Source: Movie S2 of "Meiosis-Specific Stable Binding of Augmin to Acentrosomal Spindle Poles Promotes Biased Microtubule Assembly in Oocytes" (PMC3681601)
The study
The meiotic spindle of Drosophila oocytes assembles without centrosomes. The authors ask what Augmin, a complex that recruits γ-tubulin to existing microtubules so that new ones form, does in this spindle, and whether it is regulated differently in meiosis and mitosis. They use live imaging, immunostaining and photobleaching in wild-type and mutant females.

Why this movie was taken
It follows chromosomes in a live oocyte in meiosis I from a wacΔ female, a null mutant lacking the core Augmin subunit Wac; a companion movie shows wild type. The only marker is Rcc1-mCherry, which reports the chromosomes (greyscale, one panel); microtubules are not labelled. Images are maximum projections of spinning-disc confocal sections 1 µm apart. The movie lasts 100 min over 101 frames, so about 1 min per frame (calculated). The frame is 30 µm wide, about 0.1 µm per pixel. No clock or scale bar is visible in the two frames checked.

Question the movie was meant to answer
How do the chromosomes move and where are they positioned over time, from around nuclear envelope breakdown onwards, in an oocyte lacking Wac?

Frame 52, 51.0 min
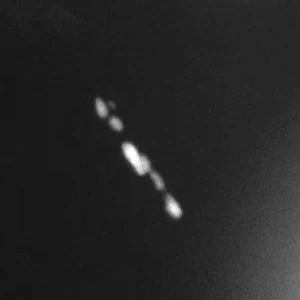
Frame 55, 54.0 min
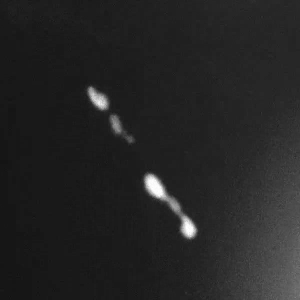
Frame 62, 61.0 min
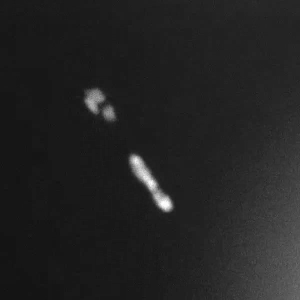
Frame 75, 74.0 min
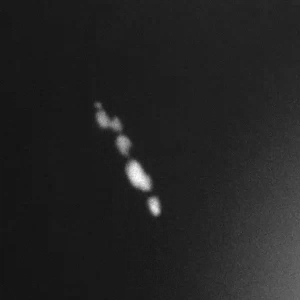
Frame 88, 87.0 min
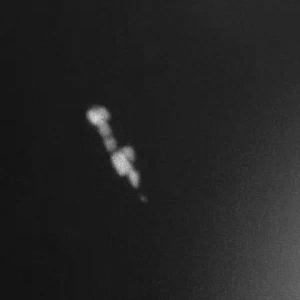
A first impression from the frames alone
The end dots move closer together as the chain shortens, so the spindle itself may be shortening. Seen: at 65 min the two terminal dots are about 17 µm apart. The dot at the bright-group end then lies progressively further in at 68, 71 and 80 min, and the opposite dot also lies further in by 74-77 min, when the set with its terminal dot spans about 11 µm. Established: achiasmate fourth chromosomes go toward opposite poles in wild-type prometaphase. Inference: if the dots ride near the poles, the large spread near 54 min and the later gathering could partly reflect spindle lengthening and shortening, and not only unstable attachments. The notes explain the reversals by attachments alone. The dots could instead be moving away from fixed poles, or the axis could be tilting.

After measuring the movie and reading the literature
End dots move inward, but spindle length unmeasured
In one fly egg cell lacking the Augmin subunit Wac, two tiny chromatin dots at the ends of a stretched chromosome chain came closer together as the chain gathered, but without any view of the spindle, and with one dot later moving out again on its own, this cannot show that the spindle shortened.

In Drosophila oocytes the small fourth chromosomes do not recombine. In prometaphase they move out along the spindle and later rejoin the rest. Does their inward movement here, between 65 and 77 min in one wac-null oocyte, show the spindle shortening?

The needed test, pole-to-pole length, cannot be made: microtubules and poles are unlabelled and only projections exist. The claim about the spindle is therefore undecided.

What is seen is narrower. Both end dots can be measured together in 3 of 13 frames; their separation falls from 16.6 to 12.5 µm between 65 and 70 min, while bright chromosome spread falls from 13.8 to 8.6 µm. Each dot carries about 1% of the signal, consistent with a fourth chromosome but not proof of one. In this window both dots approach the chromatin centre as the chain gathers (r=0.77 and 0.66, 6 frames each).

Over the longer record the two dots disagree. The upper dot follows chain spread (r about 0.9, 15 frames), which supports the reader. The lower dot does not (r about 0.25, 14 frames): it is 7.0 µm from the centre at 65 min, 4.8 at 70 min, and 7.7 at 86 min with the chain still short, then moves about 2 µm inward in one minute with the chain unchanged. The upper dot's agreement is partly built in, because it is scored only when it sits just beyond the chain end. Small dots also lie in the central gap at 35-38 min and inside the chain at 53 min, near greatest spread, so they are not dependable pole markers. The wild-type movie shows similar out-and-back dots.

Pure tilt is unlikely because distances change by different factors; a small tilt is possible.

The source paper plots the gathering: one of six wac traces in Figure 1B matches this movie, with fourths excluded. It says that chromosome spread and spindle length are closely coupled and hard to separate. Figures 2-5 give no length time course; Figure S2, the two-colour wac time-lapse, was unavailable.

The idea is already in print. Majekodunmi et al. state that pole distance limits dot separation and rises and falls during prometaphase; Hughes et al. describe oscillating, retracting achiasmate chromosomes and cite spindle contraction after congression.

I favour ordinary excursions of the small chromosomes with gathering of the large ones (about 55%, lowered after the upper-dot test), with spindle shortening as the main rival (about 30%). Cause is untested, and nothing here extends beyond one wac oocyte.

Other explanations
1) Spindle shortening carries the dots in: about 30% as the main cause; about 50% that some shortening occurred. For: separation and spread fall together; upper dot r about 0.9; the spindle is reported to contract after congression and pole-pole distance to rise and fall in prometaphase; the paper says spread and spindle length are coupled. Against: the lower dot moves out again without the chain, dots lie in the interior near maximum spread, and a dot near the chain end follows the chain whether or not the pole moves. 2) Axis tilt in projection: about 8% as the main cause. For: 2D only. Against: tilt scales all axial distances alike, but from frame 66 to 71 dot separation scaled by 0.75, spread by 0.62, and the upper dot-chain gap grew from 1.2 to 2.5 µm; about 40° of tilt would be needed. A small part is not excluded. 3) Merging, focus or bleaching artefact: about 5%. Merging limits and biases the measurable frames but does not create the visible dots. 4) Dots are not fourths but fragments or stretched arm tips: not excluded, no specific label, and the dots seen at different times are not shown to be the same two; small size and repeat in wild type favour fourths.

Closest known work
Nearest opened: PMC7202005 (Majekodunmi 2020, passages): dot-dot separation is limited by pole distance, and pole-pole distance increases and decreases over normal prometaphase (citing Gilliland 2009); dots sit nearest the poles. Same: essentially the reader's idea. Differs: 'dot-dot distances across species', not wac and not followed live. PMC2615114 (Hughes 2009, passages): live imaging of achiasmate homologs oscillating, crossing the midzone and retracting; spindle contracts after congression (citing Gilliland 2009). Differs: mainly X chromosomes, not wac. PMC6719438 (Costa and Ohkura 2019, passages): spindles shorter and wider in stage 14 than stage 13; population data, not wac. PMC3681601 (source, opened): spread-length coupling discussed. Gilliland 2009 itself was not found in the search and is known only through these citations. PMC3154956 and PMC4321026 were search hits only. Left as new: only that end dots drew together transiently in one wac oocyte; no new mechanism is shown.

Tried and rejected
My first reading rested on the lower dot alone; the same test on the upper dot went against it (r about 0.9), so I lowered that reading from about 70% to 55%. Changing the spread threshold (72, 85, 100) did not change either correlation. Pure tilt rejected by unequal scaling. First script gave no output and was rerun. Extents in a check before about frame 35 and faint peaks in a check, frames 25-35, include background shadow and were not used. The wild-type movie has 180 file frames with many near-duplicates; 121 were kept, some still repeats, so no rates were taken from it.

